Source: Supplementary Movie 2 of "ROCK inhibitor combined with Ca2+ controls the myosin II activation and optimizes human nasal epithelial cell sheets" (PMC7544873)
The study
The authors cut human nasal mucosa (inferior turbinate, from surgery patients) into 1.5-mm cubes, let cells grow out of the pieces in a dish (explant culture), and later make cell sheets from these cells. They test how the ROCK inhibitor Y-27632 and extracellular calcium affect the cells and myosin light chain phosphorylation.

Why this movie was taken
It looks closely at the edge of the outgrowth, here in serum-containing medium (KCM, 1.6 mM calcium) with 10 µM Y-27632; the companion Movie 1 shows the same medium without the inhibitor. The file has only a bare caption; the condition comes from the main text. It is label-free, described as differential interference contrast time-lapse, so grey levels report no marker. Single panel. Filmed for 8 h on day 7 of culture; the printed clock runs from 00:00:00 to 08:00:00 over 25 frames, so about 20 min apart. No scale bar is given.

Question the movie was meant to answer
How do cells at the edge of the outgrowth move over 8 h when ROCK is inhibited, in what direction, and together or separately?

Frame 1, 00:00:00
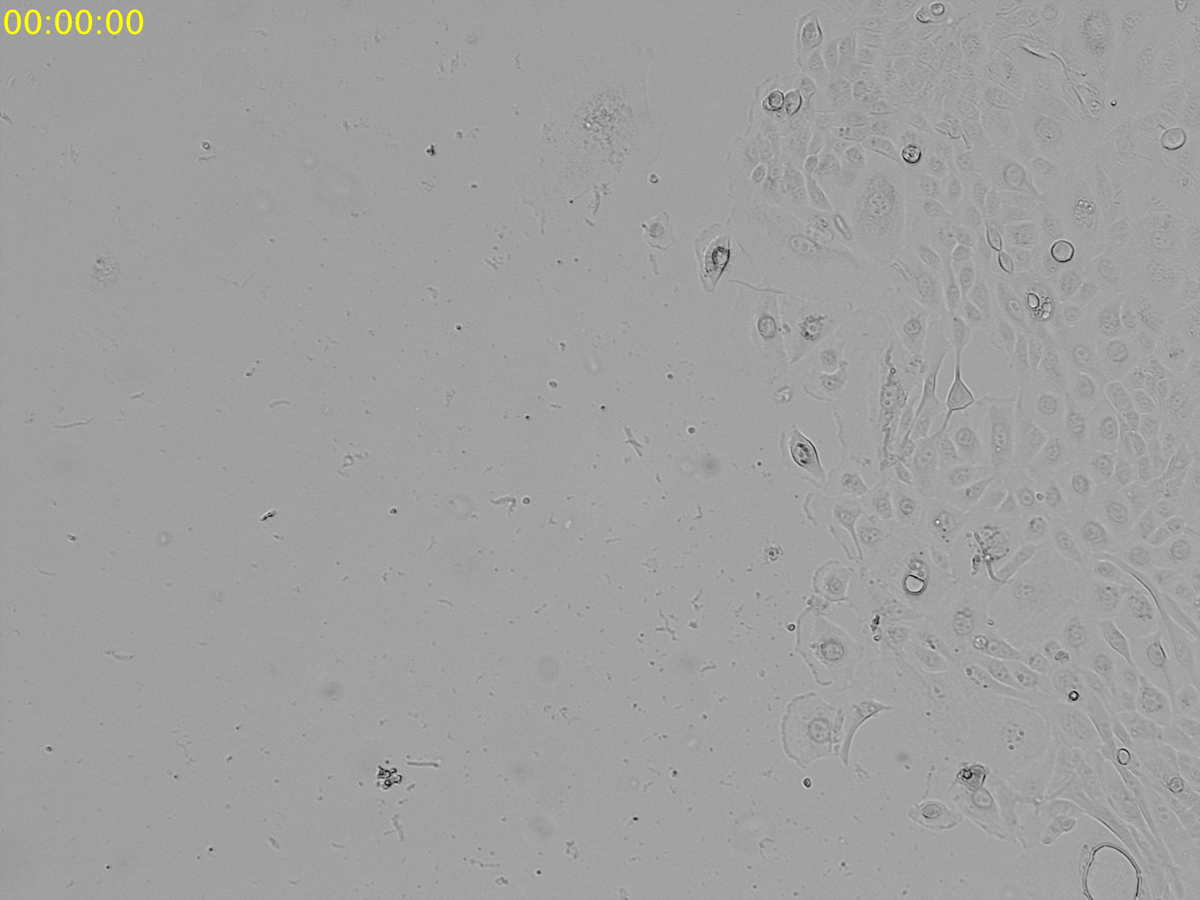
Human nasal epithelial cells have crawled out of a mucosal explant, which lies outside the view, and after seven days they form an outgrowth, apparently one cell thick, facing bare dish. In epithelia generally, such a sheet advances when border cells push out actin-rich lamellipodia and grip the substrate, while cadherin junctions, which need calcium (ample here at 1.6 mM), link them to followers. ROCK promotes myosin light chain phosphorylation, both directly and by restraining myosin phosphatase, and the resulting tension pulls up cell rears, tightens junctions and restrains spreading. In cultured keratinocytes, 10 µM Y-27632 more than halves this phosphorylation without abolishing it (PMC10508688). With tension lowered, the movie asks whether edge cells advance, which way, and whether they stay together.

At the start, the interior cells are packed closely in a cobblestone-like pattern, some small and some very large and flat, with long slender cells bundled toward the lower side. The border is looser and ragged: several cells spread broad, thin skirts toward the open dish, which probably are lamellipodia, while a few spindle-shaped or rounded cells sit apart just ahead, and a very flat, granular cell lies farther out. Scattered round, refractile cells may be dividing, dying or loosely attached, and a few cells hold large vacuoles. Direction and cohesion of movement remain untested.

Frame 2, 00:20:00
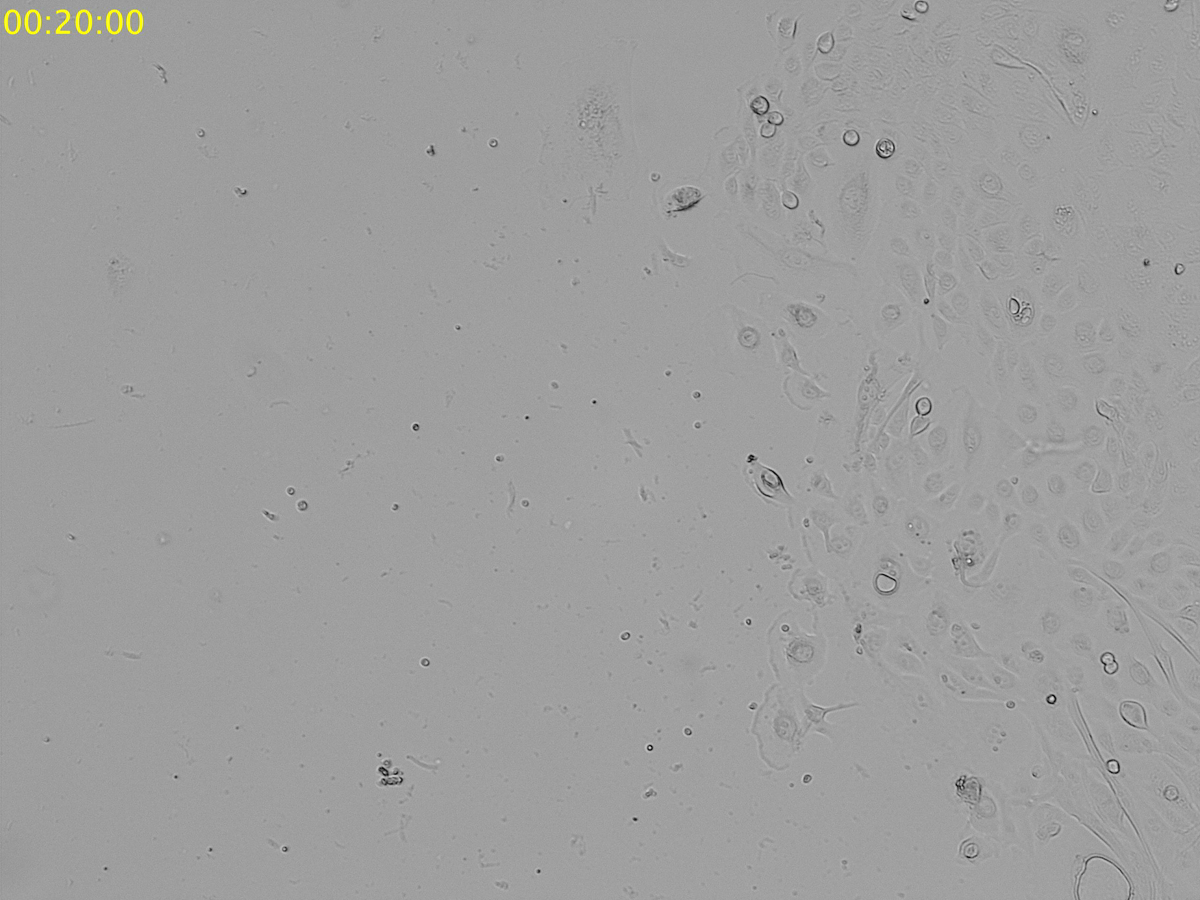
The outgrowth is advancing into open dish, and the followers move with the edge. Over these 20 minutes, recognisable cells deep in the sheet, including the vacuolated ones, shift the same way by nearly a small cell's width, while most debris on the dish stays put, so this is not stage drift. Broad-skirted border cells go slightly farther and keep their lamellipodia facing outward, suggesting active crawling at the front. The comparable movement behind them suggests that followers crawl too, or are drawn along through junctions; this movie cannot separate traction from pulling.

Cohesion is not complete. The dark, detached cells just ahead take their own oblique paths, in different directions, and the very flat granular cell farther out barely moves. Inside the sheet, the triangular cell strung on long processes has lost that shape; a small round cell touching a lens-shaped one now lies there, so it probably let go of its processes, perhaps to divide, since the two could be its daughters. Whether ROCK inhibition causes this behaviour needs the untreated movie.

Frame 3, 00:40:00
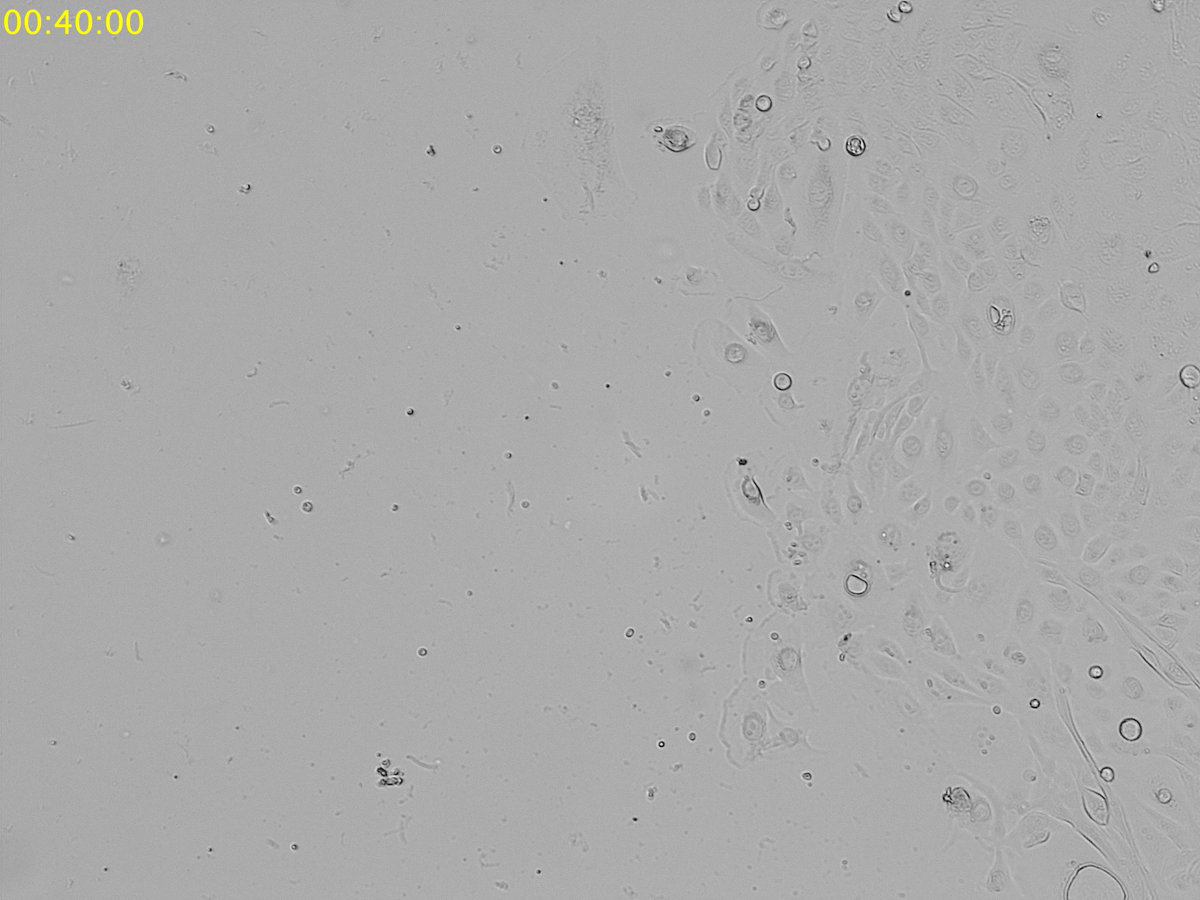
The sheet keeps advancing into open dish at much the same pace, and the movement still reaches well behind the border. Vacuolated interior cells shift outward about as far as many front cells, and cell-to-cell spacing is largely kept. At the lower border, a broad-skirted cell and its star-shaped neighbour move out together, while the neighbour's long rear process shortens. Rear release therefore still works for this cell, perhaps through adhesion turnover or remaining myosin activity.

Border behaviour is varied. The dark spindle cell now shows a wide, thin skirt toward the open dish, probably a lamellipodium spread by actin polymerisation, which low tension would favour. The detached dark cell farther along runs parallel to the margin, faster than the sheet, and another small one drifts back toward it, so isolated cells lack the sheet's shared direction. One narrow border cell appears to have rounded up; mitosis, detachment or a loose cell settling there are all possible.

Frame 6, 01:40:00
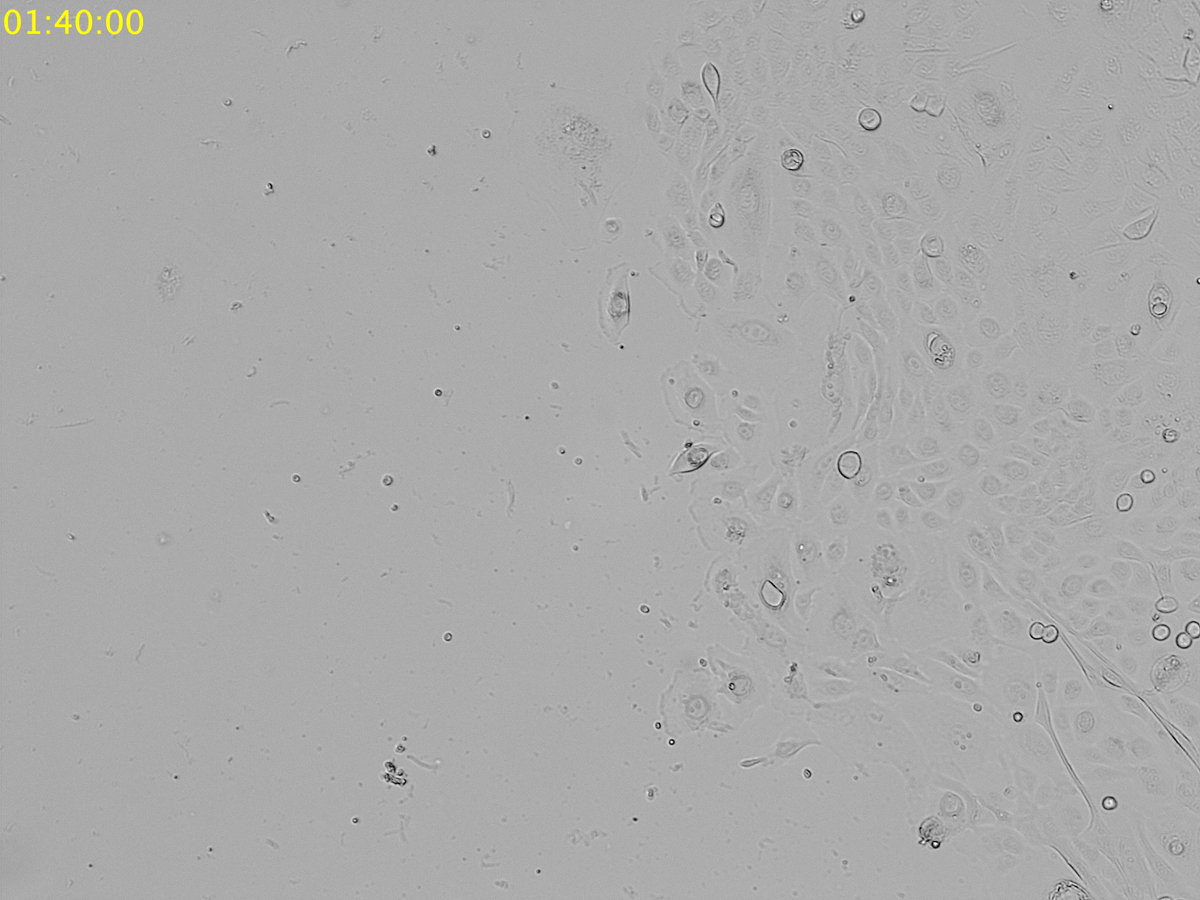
The outgrowth keeps advancing, and its cells divide as they migrate. The border cell that had rounded by 00:40 was entering mitosis: it becomes a touching pair by 01:00, and by 01:40 small flattened cells lie there, probably including its daughters. Other round cells also become pairs, and a tapered interior cell rounds up between 01:20 and 01:40, probably before division. Thus mitotic rounding and cleavage can proceed in this inhibitor, perhaps because kinases such as citron kinase, or residual ROCK activity, keep enough myosin active.

The vacuolated followers move outward about as far as the broad-skirted leaders, so the movement remains shared. Cohesion fails locally: one dark border cell leaves its skirted neighbour and crawls ahead about twice as fast as the sheet, lamellipodium leading, while another runs along the margin and out of view. At the lower border, the star-shaped cell parts from its neighbour, stretches into a long spindle, then shortens, staying behind as the neighbour advances.

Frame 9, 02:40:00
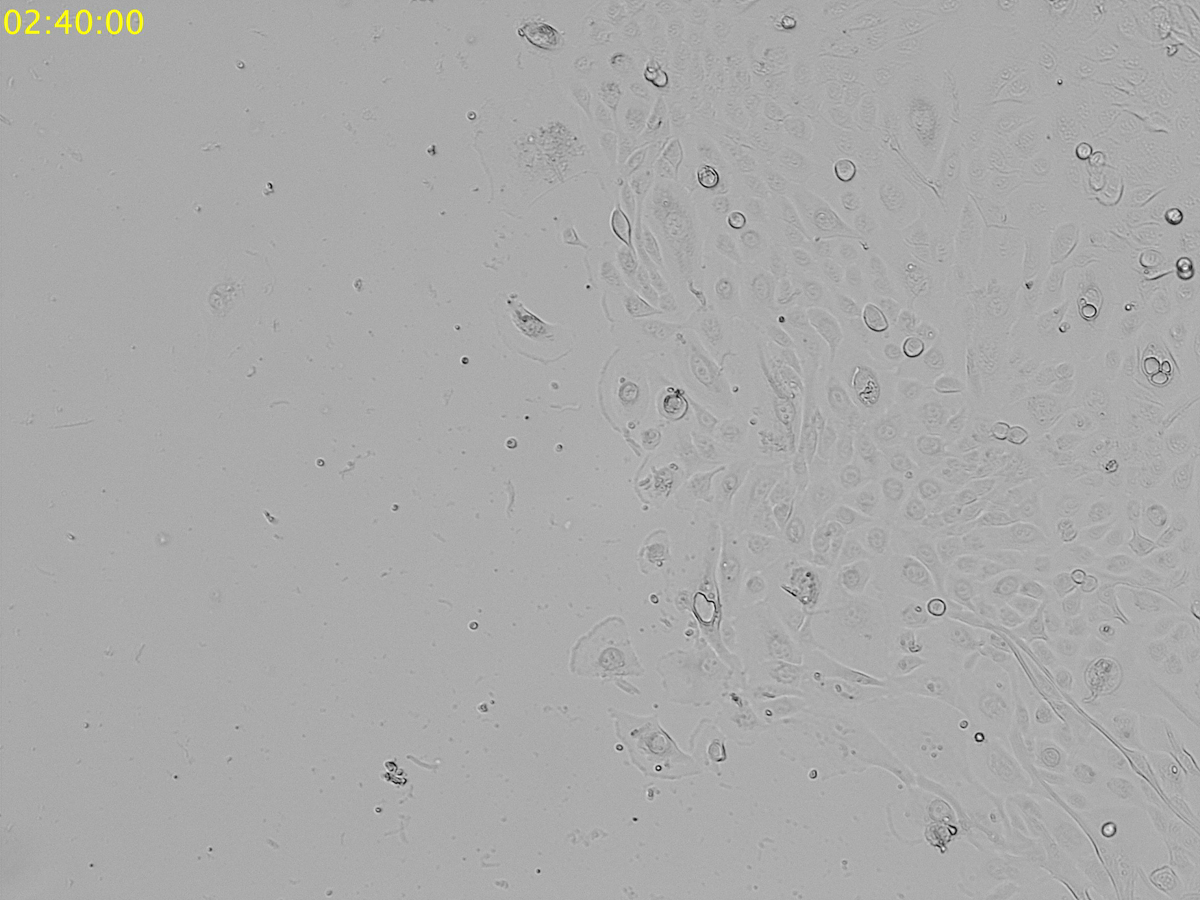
The sheet keeps its shared outward advance, but single-cell behaviour is breaking up its margin. Over this hour, vacuolated followers deep inside and a skirted leader travel similar distances, and at its upper border the sheet has almost caught up with the slower granular cell. Two touching skirted cells at the lower border separate after 02:00 and crawl obliquely apart, so that contact did not hold; lowered tension, weak adhesion or opposing traction could each explain this. The dark cell that ran ahead slows, and its skirt now faces along the margin and back toward the sheet, suggesting it has repolarised. Another dark border cell stalls until 02:20, is overtaken by the skirted leader, and by 02:40 is moving outward again with a rounded outline, perhaps entering mitosis or dying. A thin granular body far out, probably a cell, moves steadily toward the sheet.

Division continues: a tapered cell near the upper border is round by 02:00 and a pair by 02:40, and an interior cell follows similar timing. Rounding and cleavage thus take about an hour or less here.

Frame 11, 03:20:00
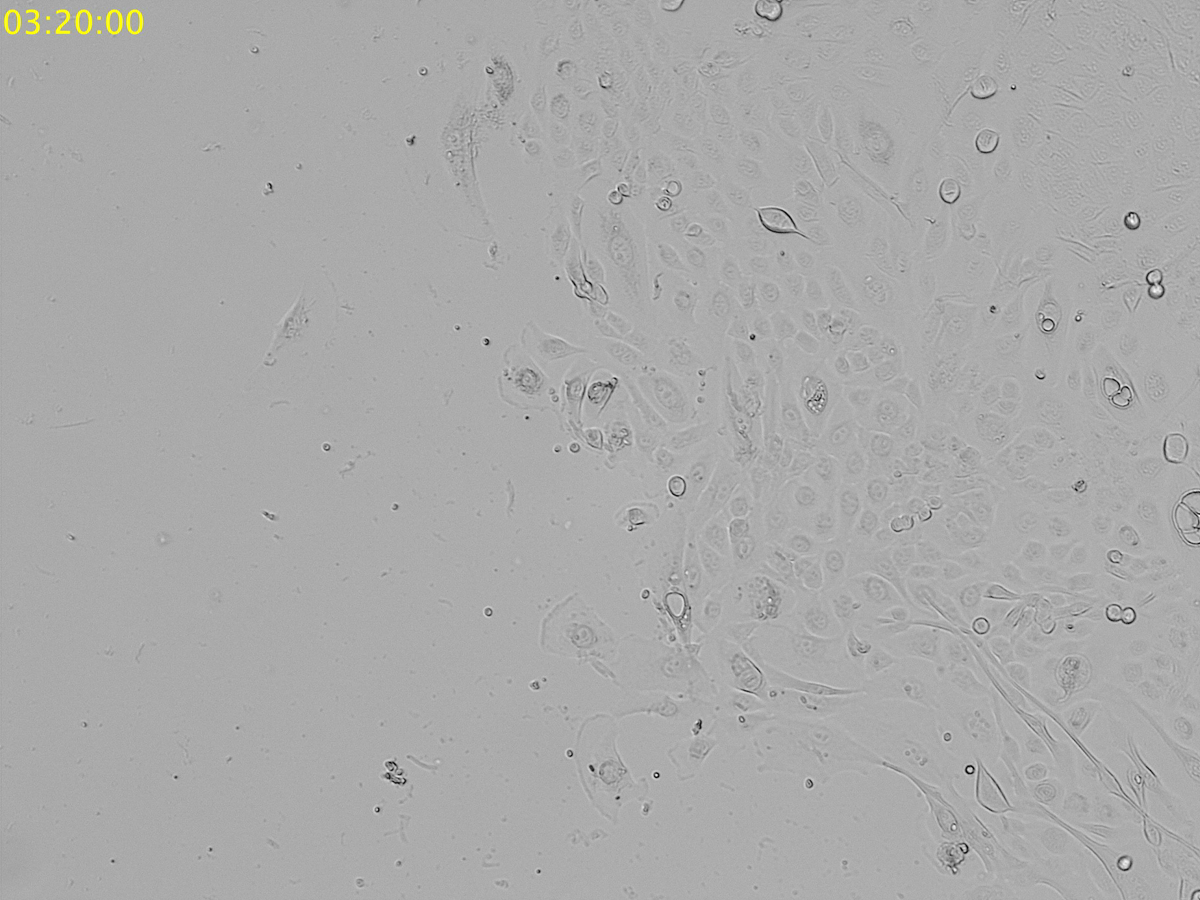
The sheet keeps advancing about as before, and cells at its front now change shape as they meet. The detached dark cell has travelled along the margin to just ahead of the skirted leader, whose broad lamellipodium has largely disappeared, leaving it narrow. The leader is crowded on several sides: a triangular, skirted cell has come forward beside it, and the previously stalled dark cell now presses against its rear. The dark cell's own skirt faces open dish. This resembles contact inhibition of locomotion, where contact suppresses protrusion locally, though crowding or overlap could also explain it. The flat granular cell, nearly stationary until now, narrows parallel to the margin and moves outward faster than the sheet. It set off before another dark cell came to touch it, which favours new polarity over pushing. The distant granular body elongates as it approaches, supporting its identity as a cell.

At the lower border, the two separated leaders keep diverging, each with an outward lamellipodium. Several round cells become pairs by 03:00 and are flattening by 03:20, so daughters respread quickly. The stalled, rounded border cell has become crumpled, not paired, which weakens mitosis as its explanation.

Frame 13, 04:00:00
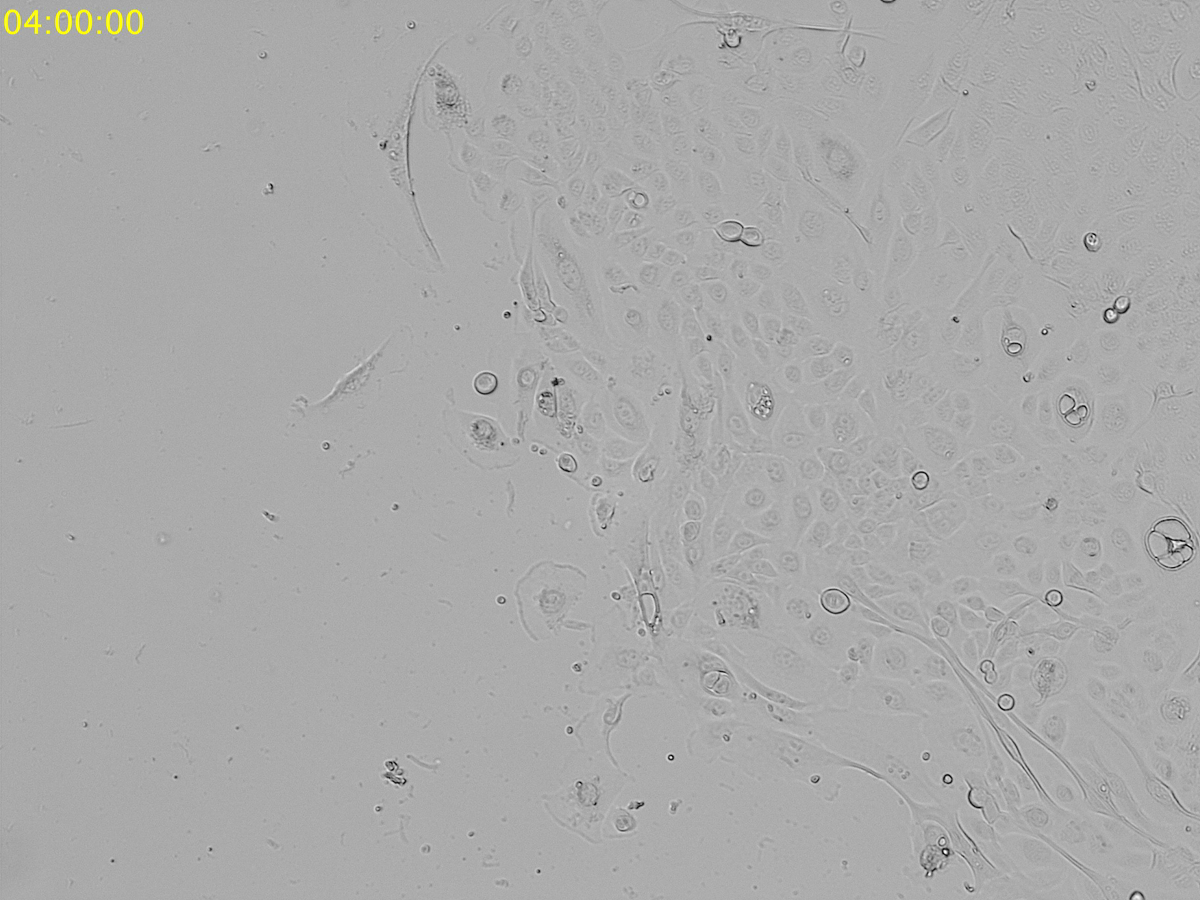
The sheet keeps moving outward at a similar pace, with vacuolated followers still travelling in the same direction, while its margin reorganises. The flat granular cell now has clear front-rear polarity: a broad, thin lamellipodium faces open dish and its rear edge is concave and drawn into long tails. It outpaces the sheet, and a gap separates much of its rear from the cells behind, though a dark cell still abuts one end, so active crawling explains its advance better than pushing.

The narrowed leader keeps its nucleus and narrow outline, neither rounding nor regaining its broad skirt, so contact or crowding remains the better explanation for that loss. The triangular skirted cell beside it does round up, pulling in its skirt by 04:00, possibly for mitosis; the dark cell moves on with its skirt facing outward.

At the lower border, the two leaders keep diverging, a cell between them stretches into a spindle, and a small follower catches up with one at more than twice the sheet's speed. The distant cell still approaches. An interior tapered cell rounds by 03:40 and becomes a pair by 04:00, whereas one small doublet stays round throughout, so not every pair is respreading daughters.

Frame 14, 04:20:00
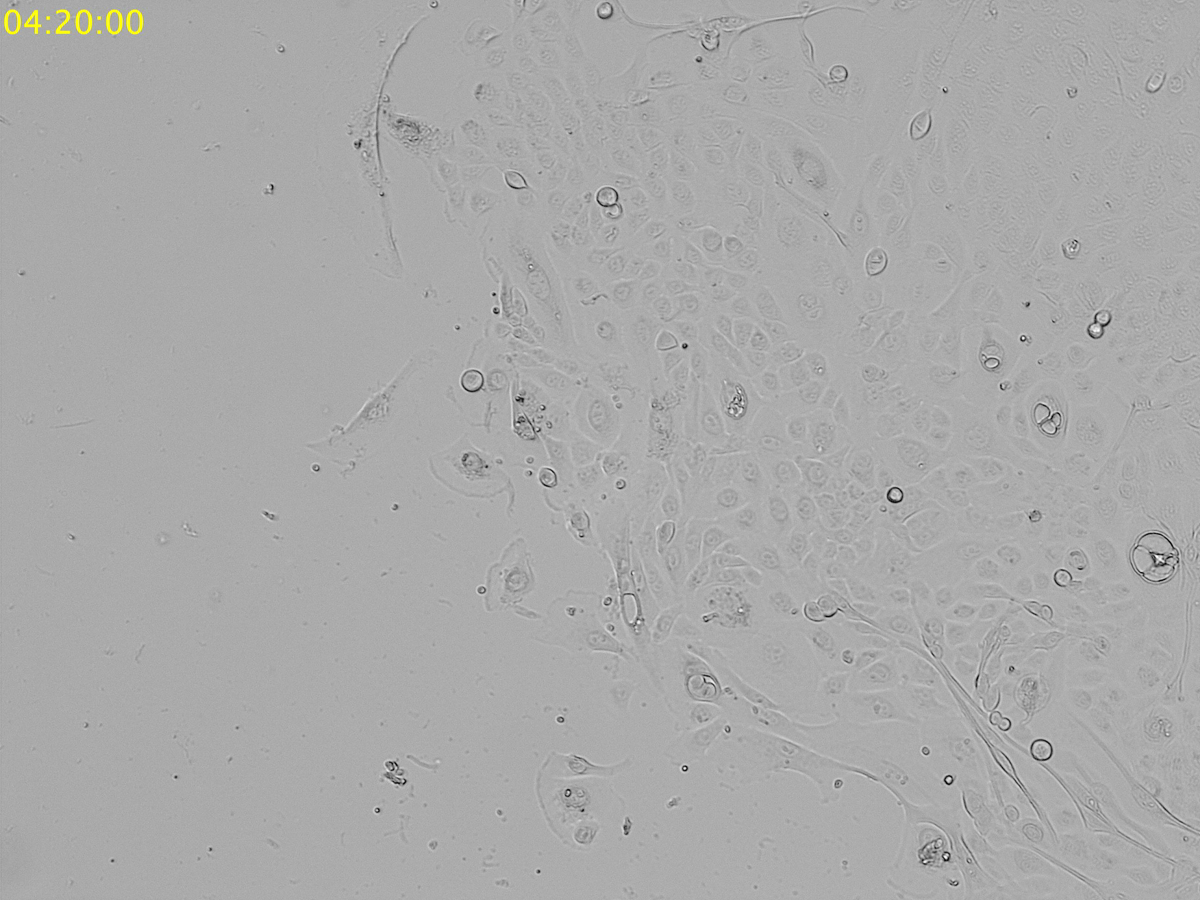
The outgrowth keeps its shared outward advance: vacuolated followers again shift about one small cell's width while most debris stays put. Cells that had separated at the margin now regroup. At the lower border, the small follower reaches the slowly moving leader and overlaps its skirt, and the spindle cell probably arrives too, leaving a three-cell cluster. Contact is visible, but new junctions are not. The other diverged leader keeps moving outward as its fan-shaped lamellipodium narrows.

At the upper border, the dark granular cell that abutted one end of the polarised flat cell's rear slides along it to the middle, moving about twice as fast as the sheet. The flat cell's tails follow it outward, so its rear can still release. The dark skirted cell travels mostly along the margin, and the distant cell still heads inward.

An interior pair flattens within this interval, consistent with daughters respreading, while another round cell becomes a pair. The front-rank cell that rounded up remains undivided, now touching the still-narrow former leader, so its suspected mitosis is unconfirmed.

